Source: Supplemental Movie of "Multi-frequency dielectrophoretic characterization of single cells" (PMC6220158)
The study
The authors build a microfluidic device to probe the electrical properties of single cells without labels. Cells flow in PBS through a PDMS channel on glass with two coplanar gold electrodes on its floor, set at an angle to the flow. An alternating voltage on the electrodes exerts a dielectrophoretic force on each cell, opposed by fluid drag; the applied frequency is switched in a preset repeating sequence (25, 1.2 and 2 MHz in the experiments).

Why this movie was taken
It illustrates the device in operation with HL60 cells (human leukaemia line). Brightfield, no fluorescent marker, 10x objective, single panel showing a long narrow strip of the channel. Elsewhere HL60 cells are untreated or given cytochalasin D, which blocks actin polymerization; the caption does not say which are shown, nor which frequencies were applied. Frame interval, playback speed and scale are not given, and no label identifies the bands in the image.

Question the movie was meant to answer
How do individual cells move along the channel, and what position do they take across it over time?

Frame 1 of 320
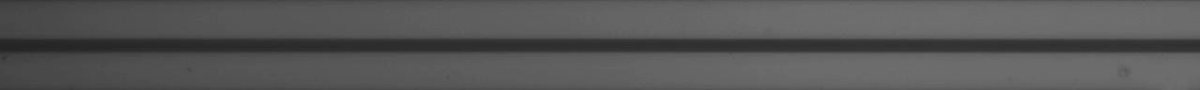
An HL60 cell, a round, non-adherent leukaemia cell, acts electrically as a conductive cytoplasm and large nucleus wrapped in a thin insulating lipid membrane. In an alternating field the cell polarizes. In a medium as conductive as PBS it is expected to be less polarizable than its surroundings and so to be pushed away from strong field, which peaks at the electrode edges (negative dielectrophoresis). Flow carries the cell along while the angled electrodes deflect it, so its position across the channel reflects the balance of electrical force and drag, and also depends on cell size. Near 1 to 2 MHz the membrane's capacitance matters strongly, including the extra area held in folds and microvilli, which raises capacitance per unit area in other tumour cells (PMC3909012); at 25 MHz the field passes through the membrane and reports more on the interior. Switching frequency thus probes different compartments of one cell.

One cell is probably already in view, a faint round body near one end of the lower band, clearly larger than the small specks elsewhere, although only movement would confirm it. The two lighter bands and the dark line between them are probably the electrodes and their gap, though nothing labels them.

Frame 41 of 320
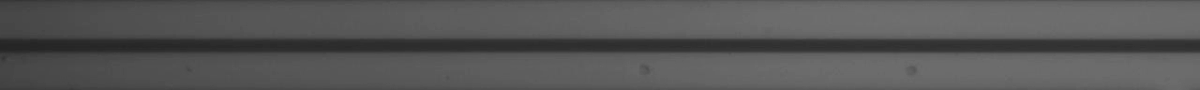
HL60 cells are now being carried one at a time along the lower band, on tracks nearly parallel to the dark line. The round body seen at the start is the first of these cells, since it has moved along the strip; a second has entered behind it. Such tracks fit a lateral balance between dielectrophoretic push and fluid drag, although flow alone would look the same if the strip ran along it. The leader has crept toward the line by about a fifth of its diameter, while the follower has stayed level, so the leader may still be approaching its balance.

The leading cell jumps about eleven diameters within two frames near the start, most likely a gap in the recording. It then advances about one diameter per frame, and part-way through it slows by about a quarter within roughly eight frames. The follower, in view at the time, keeps its pace and later crosses the same stretch without slowing. A flow change or a place in the channel therefore does not explain the slowdown. A change in that cell's own height, perhaps sinking into slower flow near the floor, is likelier but is not measured. The follower has closed about a fifth of the gap. No clear frequency-driven sideways step is visible yet.

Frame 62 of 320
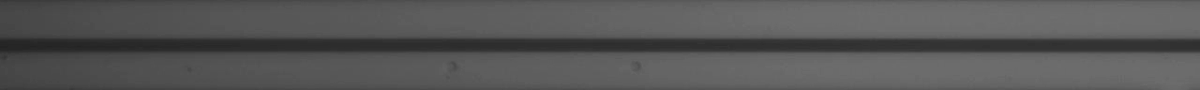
Both HL60 cells have probably just felt a change in the applied field: late in this interval they start to shift together toward the dark line, by about a fifth of a cell diameter in five frames. Before that both crept the same way much more slowly, by roughly a tenth of a diameter. A shared sideways step is what a frequency switch should produce, because each cell's polarizability, and so its dielectrophoretic push against drag, changes at once. The step is still small and needs to persist to be convincing.

Just as it begins, both cells hesitate and then surge along the strip, returning afterwards to slightly below their earlier speeds. Each gains nearly the same multiple of its own usual step, so a cell-specific cause is unlikely. Skipped frames would give exactly this; a common flow pulse remains possible.

Before, during and after the surge, the follower travels about forty percent faster than the leader and has closed about a third of the gap. Probably it rides higher above the floor, in faster flow, reflecting differences in density or electrical properties.

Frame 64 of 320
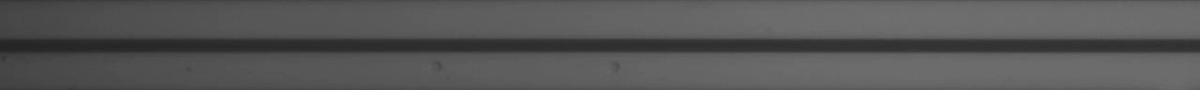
Both HL60 cells may still be drifting toward the dark line after the last apparent change in field, but two frames are too few to tell. The leader ends a few hundredths of a diameter closer and the follower does not move measurably, while the pace of the preceding drift would predict a shift near the limit of measurement. At this scale a cell has negligible inertia, so it drifts only while the forces across its track are unequal, and stops when dielectrophoretic push and drag balance again. Neither cell has turned back, so a brief disturbance that has already relaxed is not supported.

Along the strip both move steadily, with no repeat of the surge. The follower advances about one cell diameter per frame, still roughly a third or more faster than the leader, and the gap keeps shrinking slightly. A speed difference that persists while both cells sit at the same distance from the line argues against lateral position as its cause; height above the floor, set by each cell's size, density and polarizability, remains the likelier guess.

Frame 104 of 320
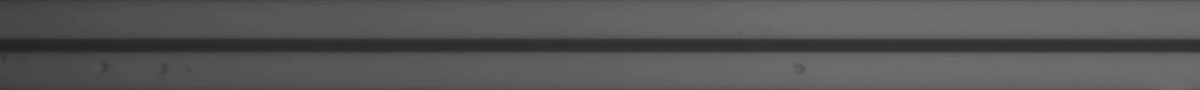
All three HL60 cells now shift sideways together, the best evidence so far of a change in the applied field. They first keep drifting toward the dark line, slowing as they go, as expected when dielectrophoretic push and drag approach balance. In about the last fifth of the interval the drift reverses, and every cell ends roughly half a cell diameter farther from the line than at its closest.

The newcomer, entering well behind, turns within a frame or so of the others, so the trigger is probably a moment in time, as with a frequency switch, and not a place in the channel. At the turn every cell also takes one step half again as long as usual. The equal factor suggests uneven frame timing at the switch, not a cellular response. Afterwards the follower and newcomer run a few percent faster while moving outward and the leader does not, too small a change for a flow pulse to explain the turn. A switch would alter each cell's polarizability at once, letting it drift until push and drag balance again. The similar displacements suggest broadly similar cells, though small differences are unresolved.

The newcomer nearly matches the follower's pace, making the leader the slow outlier; perhaps it travels nearer the floor.

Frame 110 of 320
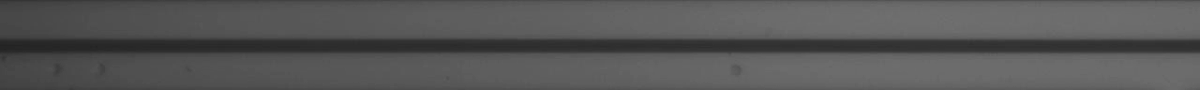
All three HL60 cells are finishing the outward shift and none drifts back toward the dark line. This persistence supports a real change of balance, probably from a frequency switch. The leader moves out most, by roughly a sixth of its diameter, and so catches up with the follower, which is almost level; the newcomer edges away by less than a tenth. The movement is slower than at the turn itself, as if each cell approaches a new point where dielectrophoretic push and drag cancel, the leader latest.

Once, midway, every cell advances only about half its usual step, then resumes its former pace without a sideways jump. A field change need not slow three separated cells equally, so a flow hiccup or uneven frame timing is likelier; this makes a timing artefact more plausible for the earlier surge too.

The follower still outpaces the leader by about a third and has closed roughly a quarter of their gap, while the newcomer matches the follower. The leading pair's crescent look probably reflects oblique light, not deformation.

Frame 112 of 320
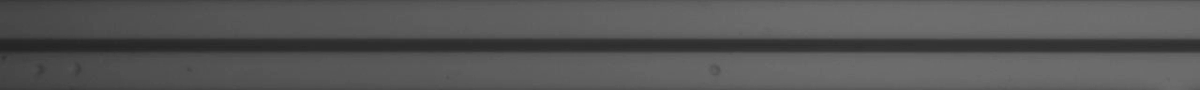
All three HL60 cells stay close to the balance they are reaching after the last turn, with dielectrophoretic push and drag nearly matched across their tracks. The leader still edges outward by less than a tenth of its diameter, and the other two do not move measurably. Two frames are too short to decide whether the slow outward creep of the newcomer continues. There is no sign of a new frequency switch.

Along the strip, each cell advances evenly in both steps, with no repeat of the brief slowdown. The follower travels between a third and a half faster than the leader and closes roughly another sixth of their gap, while the newcomer runs between them, nearer the follower's pace. The same ranking of speeds at nearly equal lateral position again points to something individual to each cell, perhaps the height at which its weight and electrical lift balance. Height is not measured here, so that remains a guess. The leading pair are now close together, but nothing yet shows one affecting the other.

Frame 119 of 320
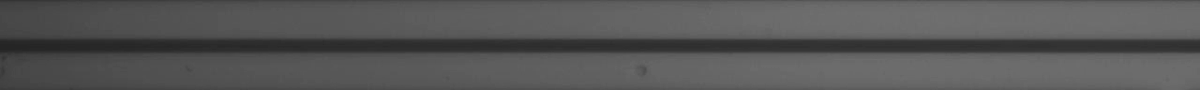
All three HL60 cells keep the lateral balance they had reached, so this stretch gives no sign of another frequency switch. The newcomer, the only cell still fully in view at the end, stays at the same distance from the dark line to within a small fraction of its diameter while advancing nearly a diameter per frame.

The leading pair passes out of view in order: the leader first, then the follower, which is only just leaving. The follower narrows the gap to less than three diameters between centres, without overtaking. Over these last frames it runs about a tenth slower than just before, while the leader keeps its pace until it reaches the edge and neither leaves its track. Hydrodynamic or electrical coupling between the pair is therefore weak at most; the slight easing could be an effect of the neighbour, the end of a transient after the turn, or measurement near the edge of view.

The newcomer holds its own pace, which the follower has now come down to match. That leaves the leader as the single slow cell, perhaps because it is larger, denser or less strongly levitated and so rides nearer the floor.

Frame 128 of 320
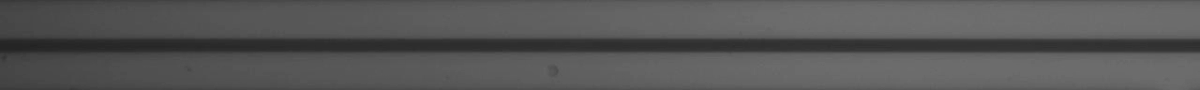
The remaining HL60 cell stays at the lateral balance it reached after the last turn, so nothing here suggests another frequency switch. It keeps its distance from the dark line to within a small fraction of its diameter, as expected if the net force across its track, dielectrophoretic push against drag, is still close to zero. The follower has now left, and its departure causes no sideways response in this cell, in line with my earlier reading that the cells travel independently.

Early in the interval the cell loses about half a step along the strip, then returns at once to roughly one diameter per frame and holds that pace evenly. This repeats the hiccup seen earlier in all three cells, again without sideways motion. Recurrence favours uneven frame timing over a cellular or electrical cause, but a brief flow dip remains possible with only one cell left to judge by.

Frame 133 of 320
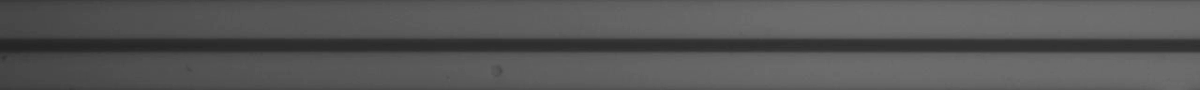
The lone HL60 cell stays in steady transport at its established lateral balance, with no sign of a new frequency switch. It advances almost one diameter per frame in five even steps, and its distance from the dark line varies by less than about a tenth of its diameter. Neither the earlier hiccup nor the surge recurs.

The cell has now held this track, after its initial settling, through much of its passage, which suggests that the field has stayed constant since the last turn and that its membrane and interior are polarizing unchanged. If the dark line does mark the angled electrodes, a track parallel to it means the cell is being guided along them by dielectrophoretic push against drag, not simply carried across; the flow direction is not marked, so this remains an inference. Its pace alone matches its pace when others were present, again supporting independent travel. No new cell clearly enters behind it.

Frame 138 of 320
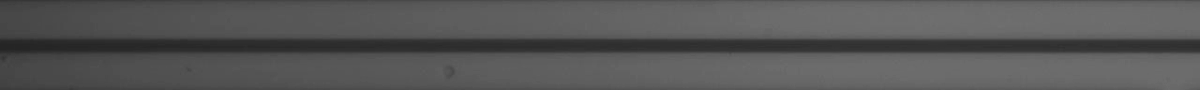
The HL60 cell is still held at its established lateral balance and gives no sign of a frequency switch. Its distance from the dark line changes by less than about a tenth of its diameter, too little to call a drift. Its outline stays round, with no visible deformation.

Early in the interval the cell advances only about half its usual step, then returns at once to almost one diameter per frame. This is the third such hiccup, and the three are spaced fairly evenly, roughly fourteen frames apart. A dielectrophoretic change should also alter the force across the track, yet the cell does not step sideways. An abrupt half-step that recurs regularly and recovers within one frame most likely comes from uneven frame timing. Periodic pump pulsation remains possible, since flow could slow a cell without an obvious lateral shift. The cell's true pace is therefore probably steady, and the slowdowns should not be read as changes in its electrical properties.

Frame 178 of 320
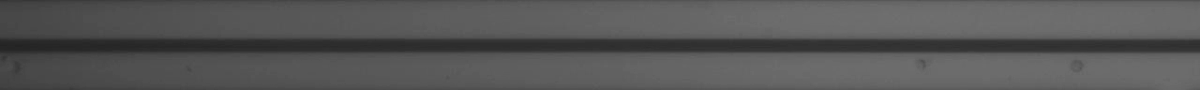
All three HL60 cells drift toward the dark line after a long steady stretch, probably because the frequency has switched again and their repulsion from strong field has weakened. The remaining earlier cell takes a double-length step near the start and holds its track. About half-way through the interval it surges forward by four to five diameters and then moves inward by roughly a third of a diameter. A surge also preceded the first inward shift, so surges seem to accompany this switch. The cell that has just entered surges by the same multiple, about five of its own steps, which favours frames lost at that moment over a flow pulse.

After the surge the earlier cell travels slightly under a tenth slower. Weaker levitation, lowering it into slower flow near the floor, could explain that, though height is not measured.

Two new cells enter well behind, the first just before the surge and the second after it, and move inward too. The first shifts most, about a diameter, having entered well outside the usual track. It outpaces the second, widening their gap, consistent with individual differences in height, size or polarizability. None has clearly reached a new balance, and the earlier cell is about to leave.

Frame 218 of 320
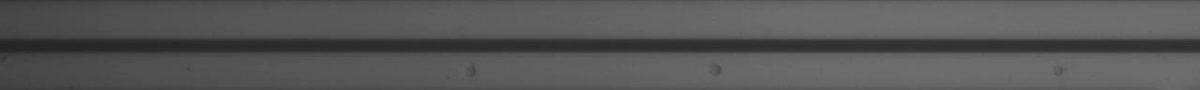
All three HL60 cells now behave as if repelled more strongly from the electrode edges, probably because the frequency has switched again and changed how their membranes and interiors polarize. The two cells already in view first creep about a fifth of a diameter closer to the dark line, then reverse together just before mid-interval, though more than fourteen diameters apart. They move out quickly at first and then slow, as expected when dielectrophoretic push and drag come back into balance. The second cell moves out by roughly half a diameter and the leading one by more than three-quarters, having started nearer the line. At the turn both also take one step about half again as long as usual, as at the earlier outward turn.

An inward shift followed by an outward one repeats the earlier pattern, about a hundred frames after the last outward turn, which fits the preset repeating sequence. Which frequency drives each step remains unknown.

The leading cell travels about a quarter faster than the second, widening their gap by more than half, yet it ends only about a tenth of a diameter farther from the line. A third cell enters just inside that track and joins it. Their outer balances therefore look similar, while height, size or density may set their speeds. The earlier cell has left.

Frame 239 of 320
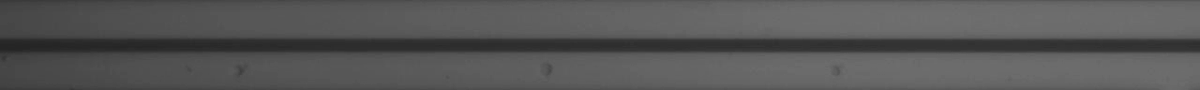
All three HL60 cells stay at the lateral balance they reached after the last outward turn. Each keeps its distance from the dark line to within about a tenth of a diameter, so dielectrophoretic push and drag appear matched and nothing clearly suggests another frequency switch.

Along the strip, the middle cell is the slow one: the cells ahead and behind travel about a third faster, so the gap in front widens by a quarter while the gap behind shrinks by about a sixth. The middle cell looks larger and more sharply outlined than its neighbours. It may therefore be bigger, or travelling at a different height, probably in slower flow near the floor; the image cannot separate these.

Twice, all three cells take exactly half a step without moving sideways. The dips are thirteen frames apart, the spacing seen before, although the rhythm restarted after the irregular long step at the last turn. The hiccups affect slow and fast cells by the same factor and look independent of cell polarization, favouring frame timing, though pump pulsation remains possible.

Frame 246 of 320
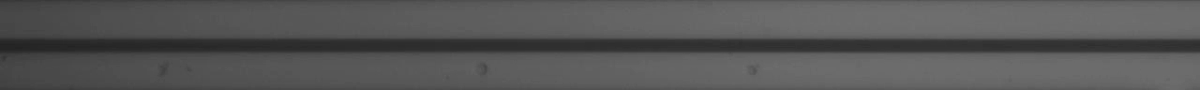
The three HL60 cells remain near the lateral balance they reached after the last outward turn. The cells ahead and behind now sit roughly a tenth of a diameter closer to the dark line than they did through most of the preceding stretch, while the larger middle cell has not moved measurably. So small a shift is near the measurement limit. It could be a frequency switch that changes the balance only slightly; only continued inward drift would make a larger one convincing.

At the start, every cell advances one and a half usual steps, then resumes an even pace. The equal factor in all three favours uneven frame timing over a change in polarization. Because a similar long step accompanied each of the two outward turns, it may still mark a moment when the field was switched.

The middle cell is still slowest: the cell behind travels nearly a third faster and is closing on it, but the cell ahead is now only about a fifth faster, having slowed by about a tenth. This leading cell passes a stationary speck without stopping, so nothing suggests adhesion to it.

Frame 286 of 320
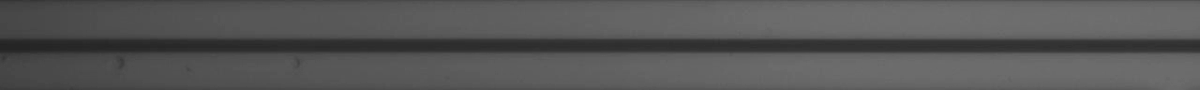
The HL60 cells make a third shared inward shift, probably because the frequency has switched again and the electrode edges repel them less. The two cells still fully in view hold their tracks, surge forward, then drift about two-thirds of a diameter toward the dark line, slowing until they nearly stop near the end. That decay fits dielectrophoretic push and drag regaining balance. The shift comes about a hundred frames after the previous inward one, strengthening the case for the repeating sequence. The leading cell leaves near the surge, too early to judge.

In the surge each cell gains roughly three of its own usual steps, so the faster cell gains more distance. This favours frames lost at the switch over a biological acceleration.

The rear cell runs about seven percent slower for roughly ten frames while it moves inward, then recovers almost fully on the inner track; the other keeps its pace and later gains a few percent. The rear cell's speed advantage therefore ends near a quarter instead of a third. A dip that passes while the cell stays on the inner track fits a transient tied to the sideways movement better than a lasting loss of height, though height is unmeasured. Both finish equally far from the line, so their lateral responses look similar.

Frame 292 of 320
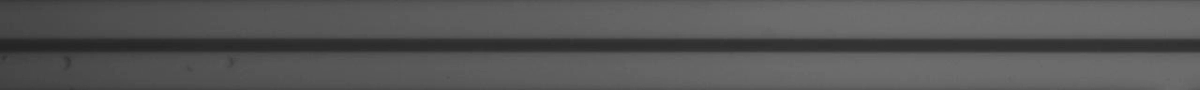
Both HL60 cells have settled at the inner balance they reached after the last apparent frequency switch. Each now keeps its distance from the dark line to within about a tenth of a diameter, which supports my reading that their inward drift had ended with dielectrophoretic push and drag matched again. Nothing here suggests a new switch. If the sequence repeats about every hundred frames, an outward turn should come soon; its arrival or absence would test that idea.

Along the strip, both cells advance in even steps, without a surge or half-step. The rear cell still travels about a quarter faster and closes roughly a fourteenth of the gap, so its reduced advantage since the switch has persisted. Equal lateral positions with unequal speeds again point to something individual to each cell, probably its height above the floor, set by size, density and electrical lift. None of these is measured here.

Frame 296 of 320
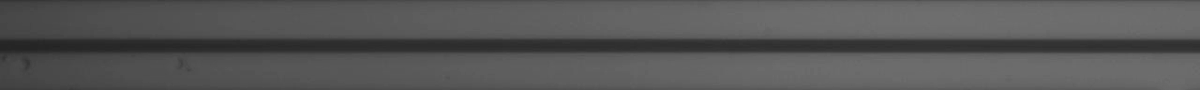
The HL60 cells may be starting the outward turn that a hundred-frame sequence predicted for about now, but the evidence is still marginal. Both keep their distance from the dark line until the last frame, then appear roughly a tenth of a diameter farther out. A shared onset would fit stronger repulsion from the electrode edges after a frequency switch. However, the rear cell is then passing a stationary speck that confuses its outline, and the leading cell is about to leave, so only continued outward drift would confirm it.

Both cells also take one half-length step and, in the final frame, a double-length one. The rear cell stays about a quarter faster through both, as lost or uneven frames would produce; a brief flow change cannot be excluded. The rear cell passes the speck without slowing, so nothing suggests adhesion. It closes about another twentieth of the gap, so its individual speed advantage persists.

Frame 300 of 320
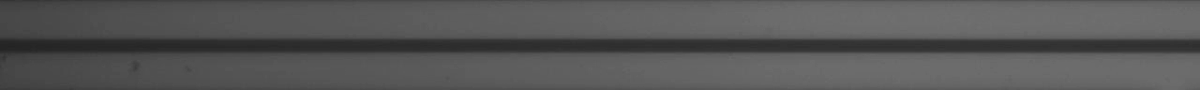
The HL60 cells now make the outward turn that was only marginal before, so the electrode edges are probably repelling them more strongly after another frequency switch. The rear cell, now clear of the speck that confused its outline, moves farther from the dark line in small steps that add up to nearly a third of its diameter. The steps do not shrink yet, so dielectrophoretic push and drag are still unequal and the cell has not finished; earlier outward turns covered half a diameter or more.

The leading cell shifts the same way at about the same rate before leaving, although so close to the edge of view it is harder to measure. Two cells turning together again point to a moment in time and not a place in the channel. The turn comes about a hundred frames after the previous outward one, which supports the repeating sequence, although the responsible frequency remains unknown.

The rear cell advances evenly, about a diameter per frame. A flow pulse is therefore an unlikely cause of the drift.

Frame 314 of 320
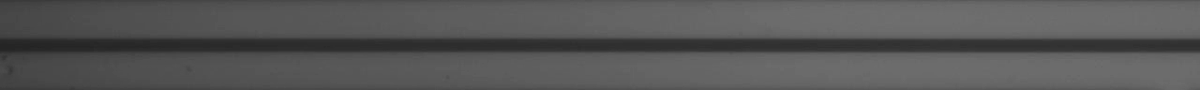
The last HL60 cell in clear view completes most of the expected outward turn, probably because the changed frequency leaves it more strongly repelled by the electrode edges. It moves roughly another third of a diameter away from the dark line, bringing the total to more than half a diameter, comparable to the earlier outward turns. The drift pauses for a few frames, during which the cell's image changes between a diffuse body and a crescent, and then resumes. It ends near the level of the earlier outer tracks, where the cell is too close to the edge of view to judge well. Dielectrophoretic push and drag may therefore be nearly balanced again, but a held track is not seen.

With only one cell left, the drift cannot be checked against a neighbour, although earlier cells crossed this stretch without moving outward, so location alone is an unlikely cause. Along the strip the cell takes one half step and also slows by about a fifth, and this slower pace lasts until it leaves. Some earlier cells eased slightly near this end too, so locally slower flow may contribute; a drop into slower flow nearer the floor, or an effect of the new field, is also possible. No new cell clearly enters behind it.

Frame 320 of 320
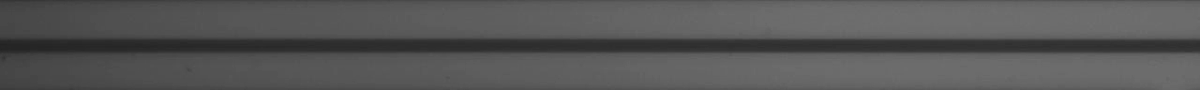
The last HL60 cell is carried out of view within the first two frames, so whether its outward drift had ended in a new balance between dielectrophoretic push and drag is never seen. No clear cell follows. The few faint spots that remain stay in place, so they are probably fixed specks, and the field's effect cannot be read without a cell to report it.

Across the movie, HL60 cells made three shared inward shifts and three outward turns, each type returning about every hundred frames, which supports a repeating frequency sequence. Cells spent nearly two-fifths of each cycle on the inner track. Late in each outer stretch all cells took an irregular long step, again a hundred frames apart, and four of the six sat about a tenth of a diameter closer to the line afterwards. This may mark a third frequency whose balance lies close to the outer one, but it is a guess because the frequencies are not marked. Lateral position tracked the apparent switches, whereas forward speed differed between individual cells. Whether their actin was intact or disrupted cannot be judged here.

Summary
An HL60 cell in PBS acts electrically as a conductive interior wrapped in a thin insulating membrane. The alternating field polarizes it, and it is expected to be pushed away from strong field at the electrode edges. Flow carries it along, so its track reflects dielectrophoretic push against drag. A frequency switch changes how its membrane and interior polarize, and therefore where it balances.

Six HL60 cells cross the view, up to three at once, the first already present at frame 1. They start to shift together toward the dark line, probably an electrode boundary, near frames 58, 158 and 257. They turn outward near frames 96, 196 and 296, usually by half a diameter or somewhat more. Between turns they hold nearly parallel tracks, as at frames 112–138. Separated cells turn together, so a moment in time, probably a frequency switch, triggers the move. The last cell leaves just after frame 314.

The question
The movie answers this partly. HL60 cells travel singly along one side of the dark line, alternating between an outer track (frames 112–138) and an inner one (frame 286). Each type of turn recurs about every hundred frames, and cells spend nearly two-fifths of each cycle on the inner track. Frames 64–104 and 178–218 show the clearest outward turns; frames 246–286 show the clearest inward drift and settling.

Two lateral positions are clear. A third is only hinted at: near frames 41 and 240 four cells move inward by about a tenth of a diameter, but near 141 no such move is resolved in the one cell present. All cells take irregular long steps near 41, 141 and 240, as they do at the clear turns. Unmarked frequencies, electrodes and scale prevent assigning a track to a frequency or extracting electrical properties. As a guess, a simple shell model of a cell in PBS predicts the weakest push at 25 MHz and nearly equal, stronger pushes at 1.2 and 2 MHz, which would fit the inner, outer and slightly shifted outer tracks in that order.

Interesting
1. Cells at similar lateral position differ in speed by up to forty percent (frames 62–112, 218–246), and one cell slows by a quarter while its neighbour does not (near frame 20). In frames 218–246 the slow cell is the largest and sharpest. Size, density or electrical lift may set each cell's height in the flow. The difference is well supported, its cause is a guess. Side-view or defocus tracking with size measurement, repeated with the field off, would test it.

2. Two cells of unequal speed finish an inward shift equally far from the line (frame 286), although an earlier pair ended about a fifth of a diameter apart (frame 195). Dielectrophoretic force grows with the cube of radius (PMC10609158) while drag grows with radius, so size and electrical differences could offset or add. Confidence is low with so few cells. Tracking hundreds at marked frequencies, with and without cytochalasin D and sorted by size, would test it.

3. Forward speed drops by up to a tenth during inward drift in four of five cells (frames 59–70, 159–170, 259–270). The three of these that stay in view long enough recover on the inner track. Three of five speed up slightly just after an outward turn. Speed may be coupled to the sideways movement itself, through the oblique flow or a brief height change, and not to a lasting change of height. Confidence is moderate for the pattern and low for the cause. Other irregular steps are exact multiples of half a step in slow and fast cells alike, so they are probably frame timing. Timestamped imaging with height tracking would test it.

